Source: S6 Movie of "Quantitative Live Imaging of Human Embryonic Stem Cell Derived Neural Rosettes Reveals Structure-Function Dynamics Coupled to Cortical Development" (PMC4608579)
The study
The authores differentiate human embryonic stem cells (H9 line) into neural rosettes, multicellular structures in which neural stem cells are arranged around a lumen, film them, and measure the direction and speed of motion relative to the rosette centre at different culture stages and under drugs acting on actin or non-muscle myosin II.

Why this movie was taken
It is the no-inhibitor control for the drug experiments. It shows early radial glial (E-RG) stage rosettes, about day 14 of culture. Cells carry HES5::eGFP, a cytoplasmic green reporter of Notch activity that marks neural stem cells. The file plays two sequences one after the other: first GFP (green), then the matching phase contrast (grey) of the same period, so time restarts at the switch. Images were taken every 5 min for 250 min per channel. Scale bar, where visible, 50 µm. No clock is visible in the two frames checked.

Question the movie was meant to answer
How do cells in untreated early rosettes move over about four hours, and in what directions relative to the rosette centre?

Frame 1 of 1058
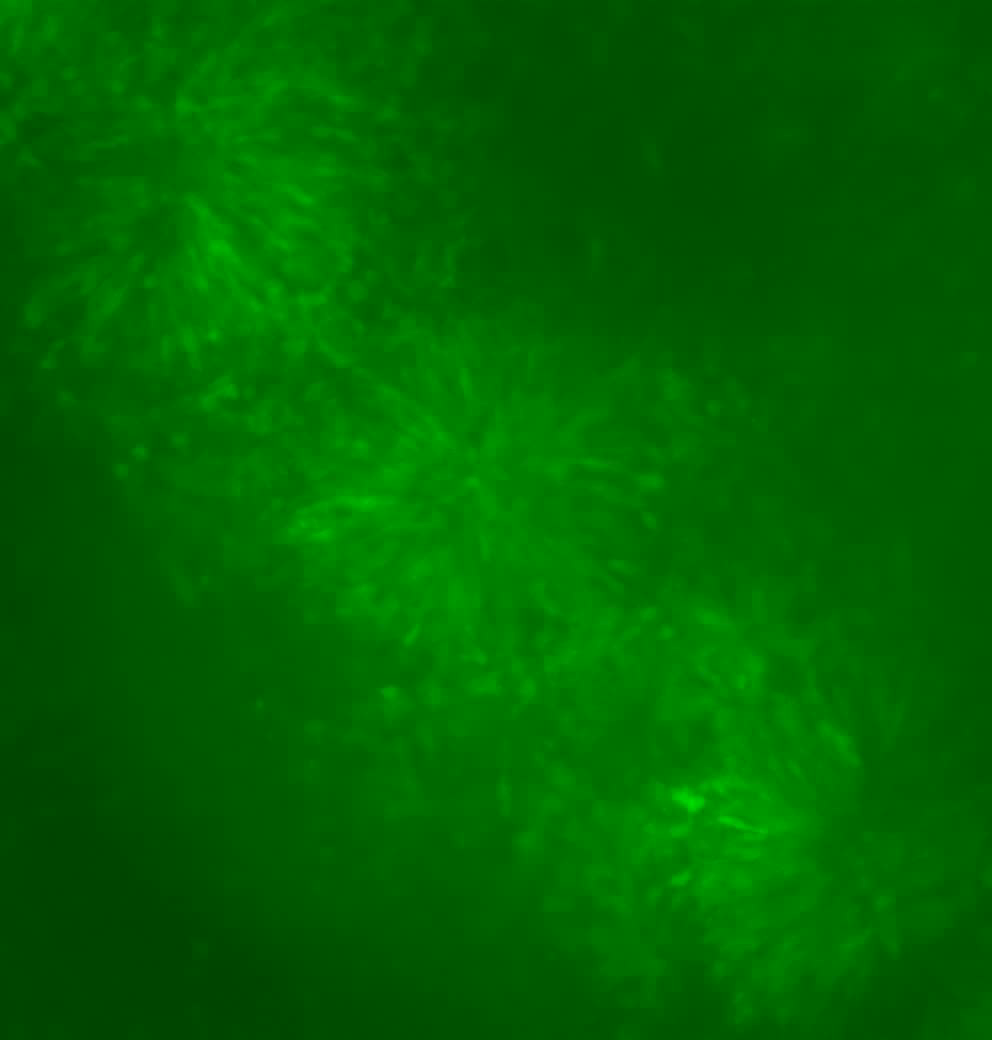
Neural stem cells here have organised into rosettes, a culture version of the neural tube's epithelium. In such epithelia, each elongated cell points its apical end, joined to its neighbours by adherens junctions and an actomyosin belt, at a central lumen, and extends a basal process outward. Known from other work, the cell body shuttles between these poles with the cell cycle (interkinetic nuclear migration): outward in G1, back to the lumen in G2 to divide. Microtubule motors and actomyosin drive this to differing degrees in different tissues, so this untreated control sets the baseline of radial movement against which actin and myosin II drugs can be judged.

At the start, at least three neighbouring rosettes hold HES5-expressing cells, indicating active Notch signalling and a progenitor state. In the upper and middle rosettes, slender GFP-filled cells radiate like spokes from a common centre, so apicobasal polarity is already established; the lowest is less regular, with a few especially bright cells. Shorter, rounder profiles lie around and between rosettes, perhaps cell bodies at the basal edge or cells seen end-on. Brightness differs between cells, probably reflecting reporter level as well as depth in this thick, blurred tissue. One frame cannot show direction of movement, and the cytoplasmic GFP does not mark nuclei or the lumen directly.

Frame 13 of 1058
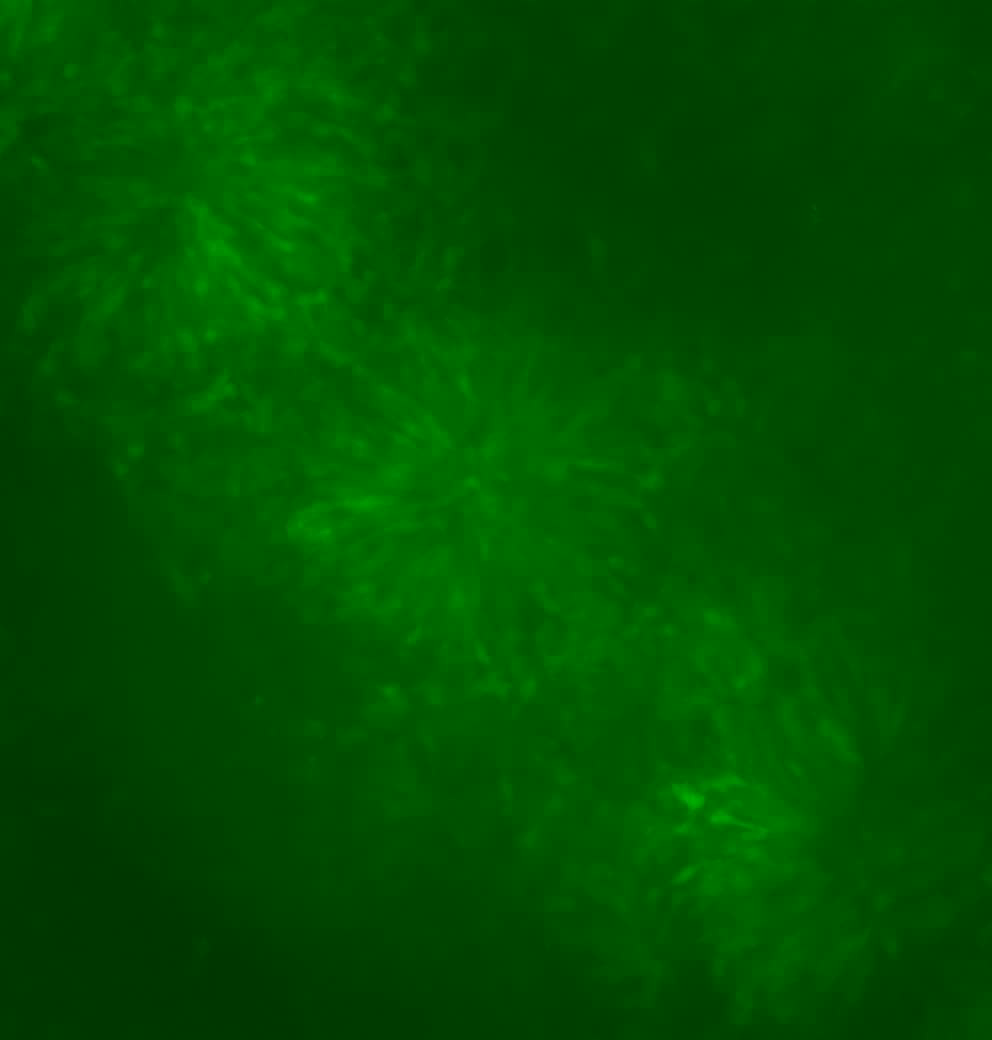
The rosettes keep their polarised architecture over this short interval, while individual neural stem cells make small local changes. If the file spreads its 50 or so time points evenly, these frames cover only about one 5-minute step. In the lowest rosette, the GFP in one bright elongated cell now looks more concentrated at one end, and a neighbour below it looks longer. Between the upper and middle rosettes, a rounded profile has become more drawn out. Cytoplasm shifting within these slender cells as the cell body moves could explain this, but so could a slight change of focus, and no direction toward or away from a centre can be read yet. In other neuroepithelia, cell bodies often move only a micrometre or so in such a time, so little net travel is expected.

The signal drops together in cells and cell-free background, so it reflects illumination or exposure, not falling Notch activity.

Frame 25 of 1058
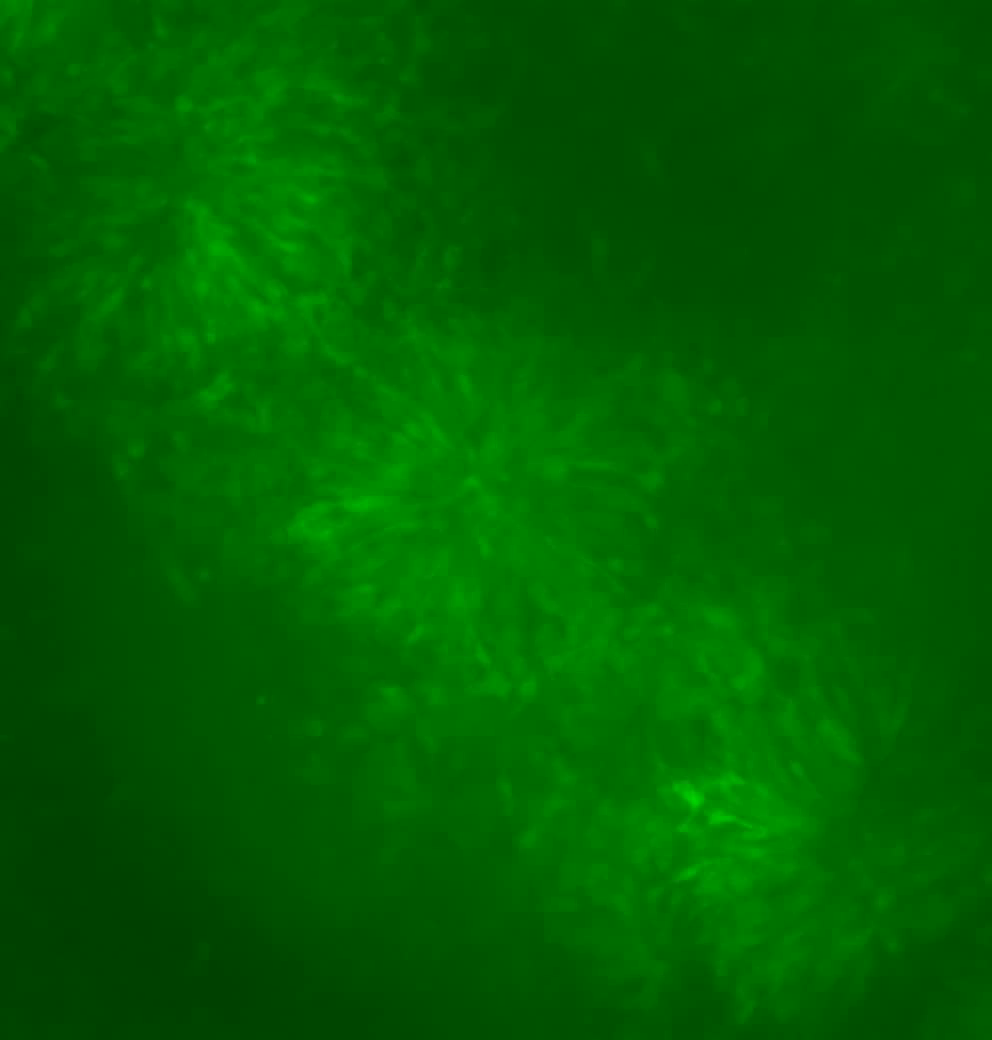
The neural stem cells keep their radial, apicobasal arrangement and barely move, as expected if this interval is again a single recording step of about 5 minutes. In the middle rosette, the spoke-like cells still converge on the same centre and the bright cells at its flank stay in place, so neither the rosette nor its presumed lumen shifts as a whole. The clearest local differences are again in the lowest rosette: the GFP-rich end of the bright cell looks slightly less compact, and the short profile just below it now reads as several fine streaks. Cytoplasm redistributing along slender cells could do this, but so could a small change of focus, and neither shows net travel toward or away from a centre.

The signal rises abruptly in cells and background together, which supports the earlier reading of changing exposure. Notch-driven HES5 transcription and GFP maturation could not brighten every cell at once this quickly.

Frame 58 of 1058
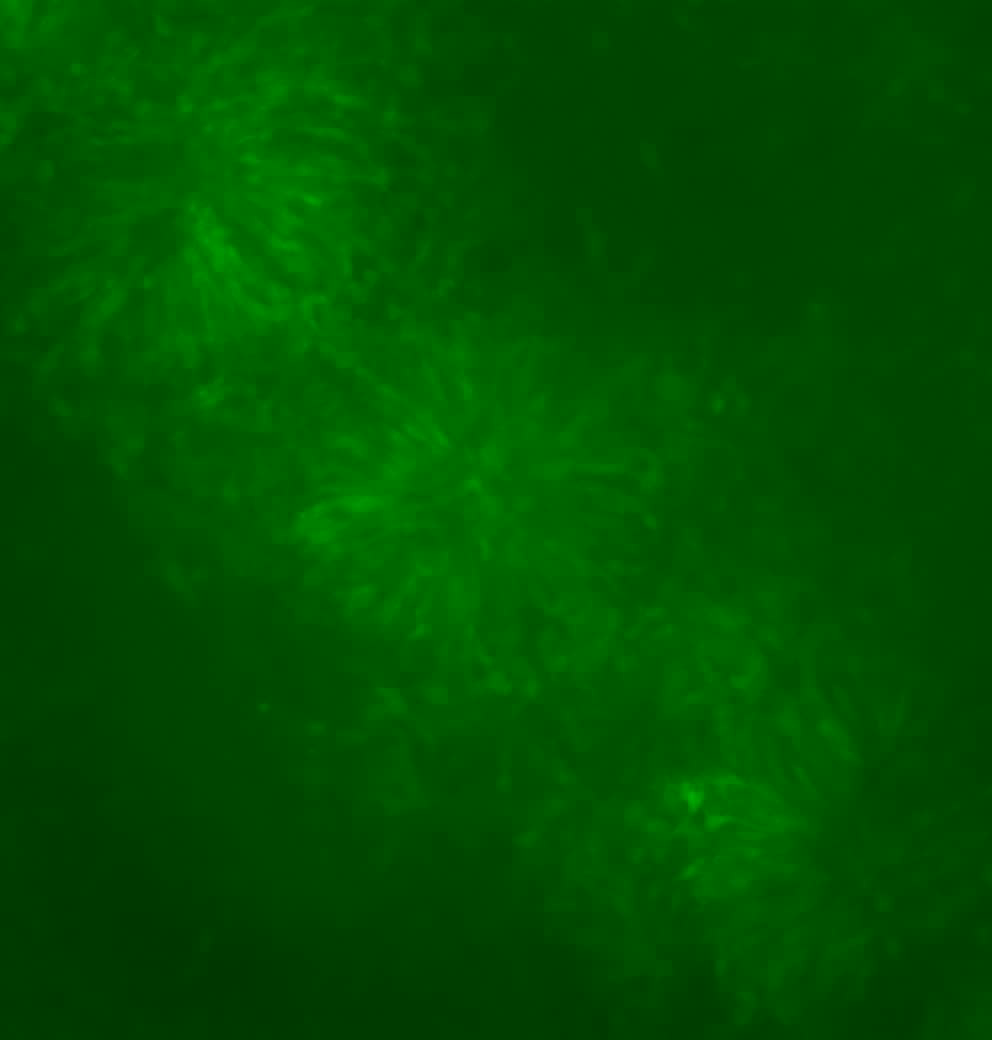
Over what is probably about three recording steps (roughly 15 minutes), the neural stem cells redistribute cytoplasm locally while the rosettes stay anchored. In the lowest rosette, the GFP-rich end of the bright cell progressively condenses from a ragged streak into a compact knot, and the cell just below it comes to look like a short, dense body with a fainter tail. Their tails and neighbouring streaks converge on one side, so this rosette is more radially ordered than I first described, and the dense ends probably lie basal to a presumed apical centre.

Cytoplasm gathering around a cell body, as in interkinetic nuclear migration, could explain the compaction, though cells tilting through the focal plane could too. The knots barely shift, so no inward or outward travel is established. Elsewhere, the spokes of the upper and middle rosettes keep their centres, consistent with stable apical attachment.

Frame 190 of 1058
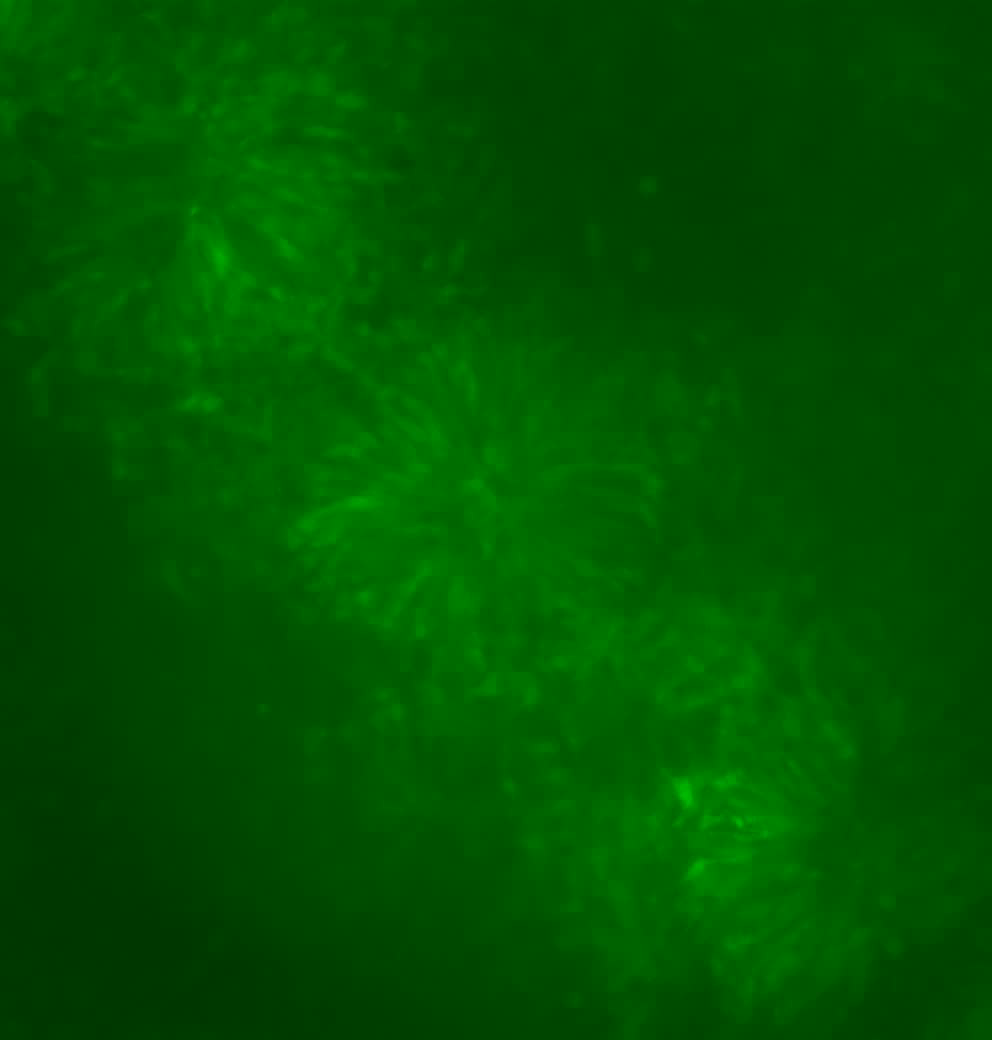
Neural stem cells within the same rosette now shift their contents in opposite radial directions, over roughly an hour if the time points are evenly spread. In the lowest rosette, the GFP-rich knot creeps slightly outward, away from where the streaks converge. Just below it, the short dense body loses its compact form early, and bright GFP later appears further along the same streak, closer to the presumed apical centre. A third cell lower down also thickens and edges slightly inward. Stage drift would carry all of them the same way, so this looks like interkinetic nuclear migration, with neighbours probably in different cell-cycle phases. The inward step is less certain, because a second cell entering focus could mimic it.

In the upper rosette, a broad fan of GFP-filled processes resolves into a compact spindle next to the centre, which persists, perhaps a cell body settling there. No division is visible. All three centres hold, so cells move within a stable, anchored epithelium.

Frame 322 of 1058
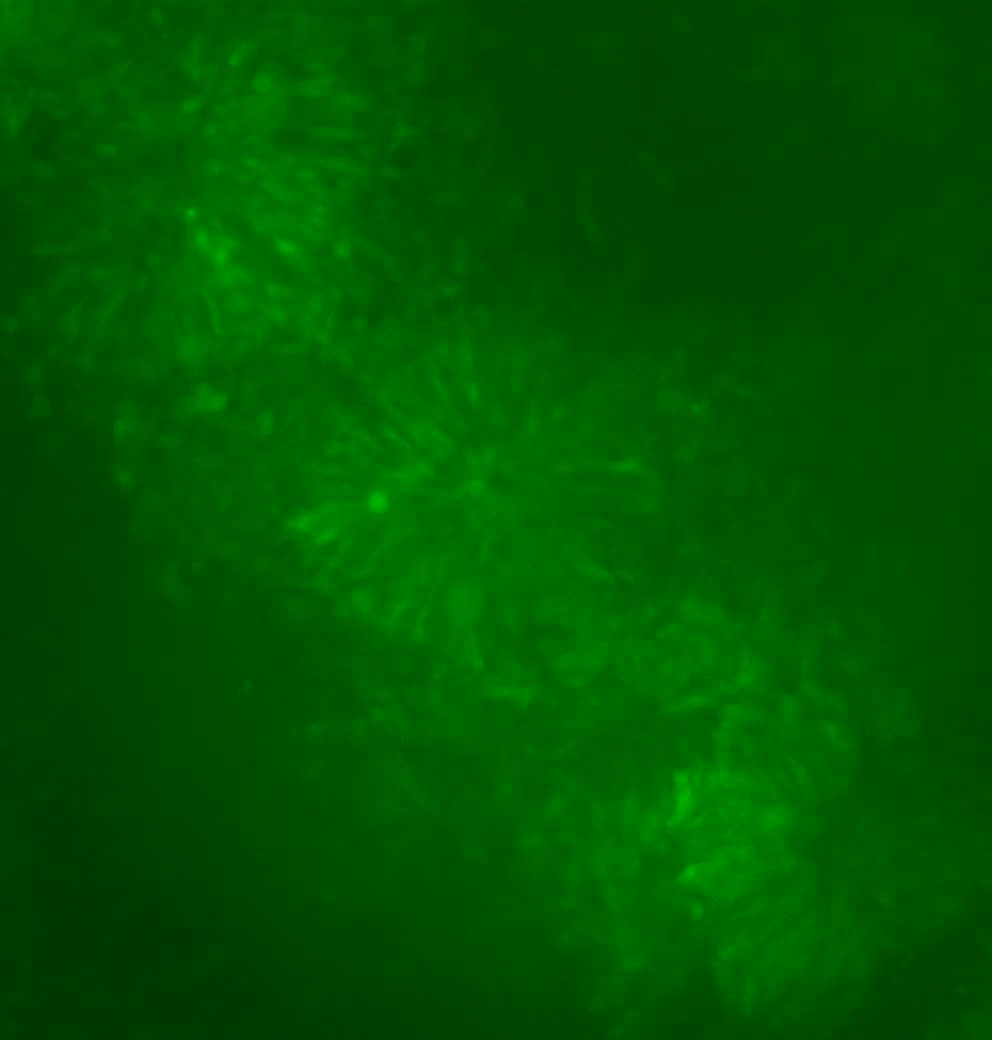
A HES5-expressing cell in the middle rosette rounds up and draws inward during the second half of this roughly one-hour interval. Over about 30 minutes a long GFP-filled spoke on one flank empties along its outer part and condenses at its inner end into a compact sphere, so its GFP centre steps toward the lumen by about an eighth of the rosette's radius. A bright wedge, perhaps a neighbour, remains at the basal edge. Human neuroepithelial cells withdraw their basal process as they round for mitosis (PMC5290330), which would fit. However, the sphere still lies about 60% of the way from the centre to the basal edge, whereas progenitors usually divide at the lumen, so a dying cell or detached fragment is not excluded, and no division into two is visible. Lower in the same rosette a larger, paler profile becomes a smooth oval, either another cell rounding or one out of focus.

In the lowest rosette, the outer knot stretches along the basal edge, while the bright signal nearer the centre disperses and the third cell slips slightly back outward, so my earlier inward readings look less secure. The upper rosette's spindle also breaks into a ragged cluster, weakening the idea of a settled cell body. All three centres stay anchored.

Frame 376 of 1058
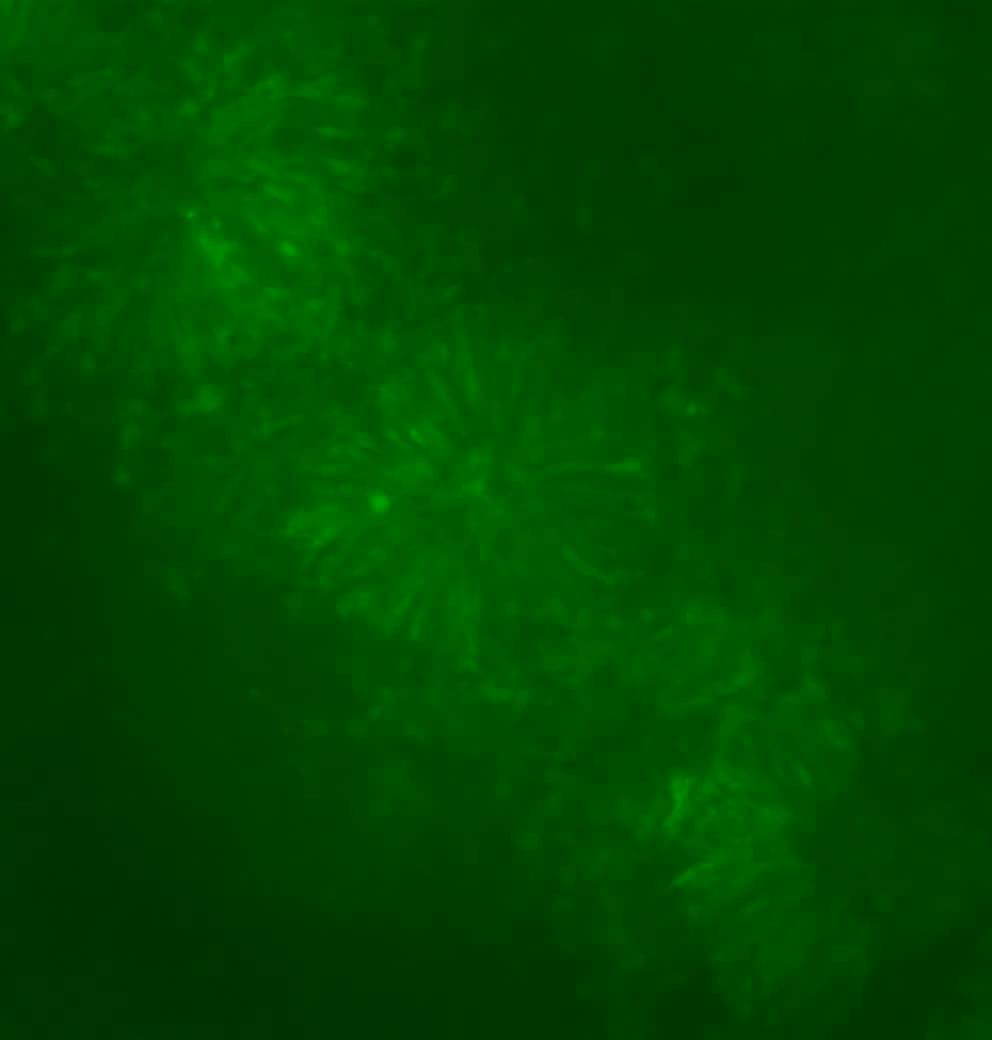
The GFP-filled sphere in the middle rosette stays circular and in place between lumen and basal edge for what is probably about 25 minutes, neither moving further inward nor splitting. A cell held rounded in mitosis would look like this, and so would a dying cell or a detached fragment. Its distance from the lumen still counts against a normal apical mitosis, but it has not broken up, so death is not shown either. The paler oval lower in the same rosette loses its smooth outline and spreads into a radial streak, which could be a cell re-elongating or leaving focus.

In the lowest rosette, neural stem cells reshape more than they travel. The outer knot narrows into a slim bar lying along the basal edge, while the third cell's blunt bright end draws out into a thin taper pointing slightly outward. Cytoplasm probably flows into a basal process, though a cell tilting through focus could look similar. Spokes around the middle rosette keep their common centre, and the upper rosette's ragged cluster holds its place, so the epithelium remains anchored while its cells change shape.

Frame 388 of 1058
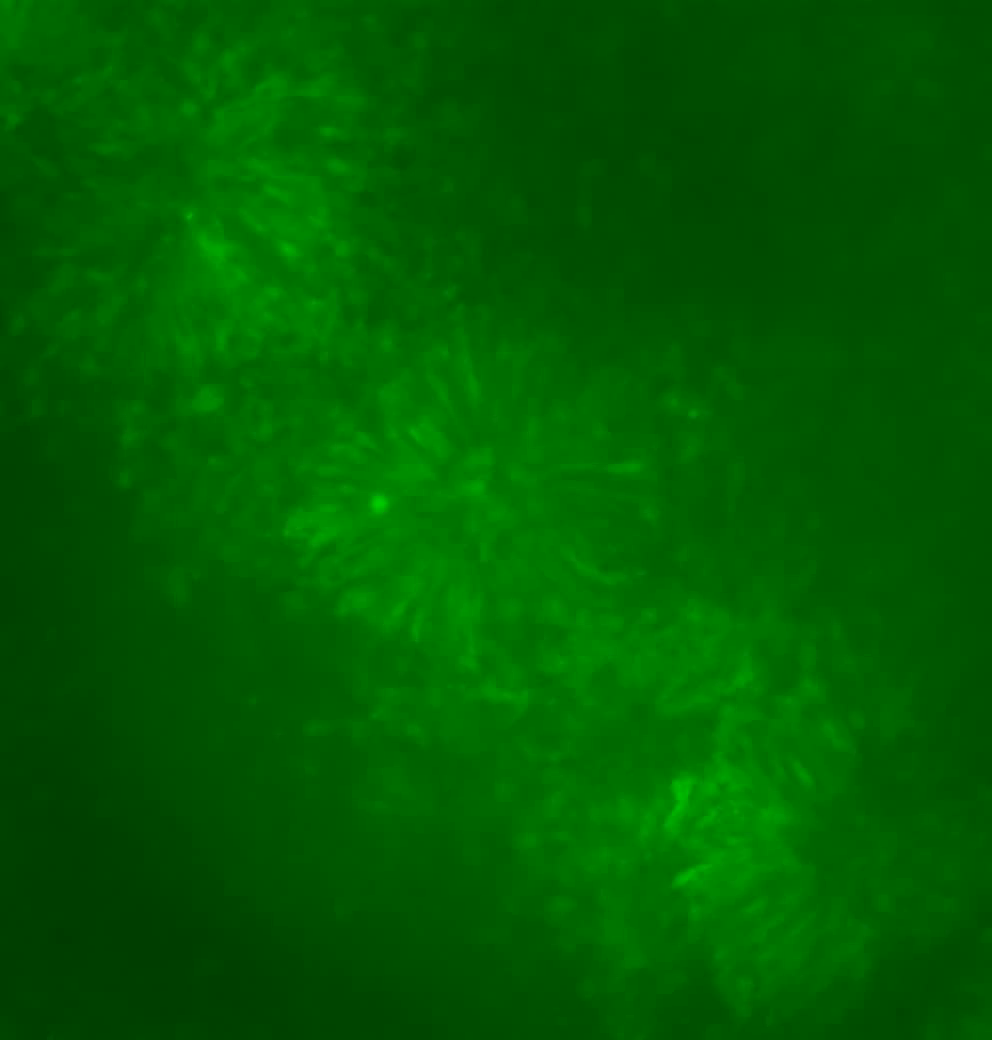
The neural stem cells hold their positions and radial arrangement over what is probably a single 5-minute recording step, too short for much cell-body travel. In the lowest rosette, the bar-shaped cell along the basal edge keeps its wider end and narrow tail. The third cell keeps its outward taper, with the GFP slightly more concentrated near its outer tip. That could be cytoplasm entering a basal process, but the change is small enough to be a focus shift, and the cell does not travel outward.

The sphere in the middle rosette is still single, circular and midway along the radius. One more step without splitting cannot separate a cell held rounded in mitosis from a dying cell or fragment. The signal jumps in cells and background together, so exposure has changed again rather than Notch activity.

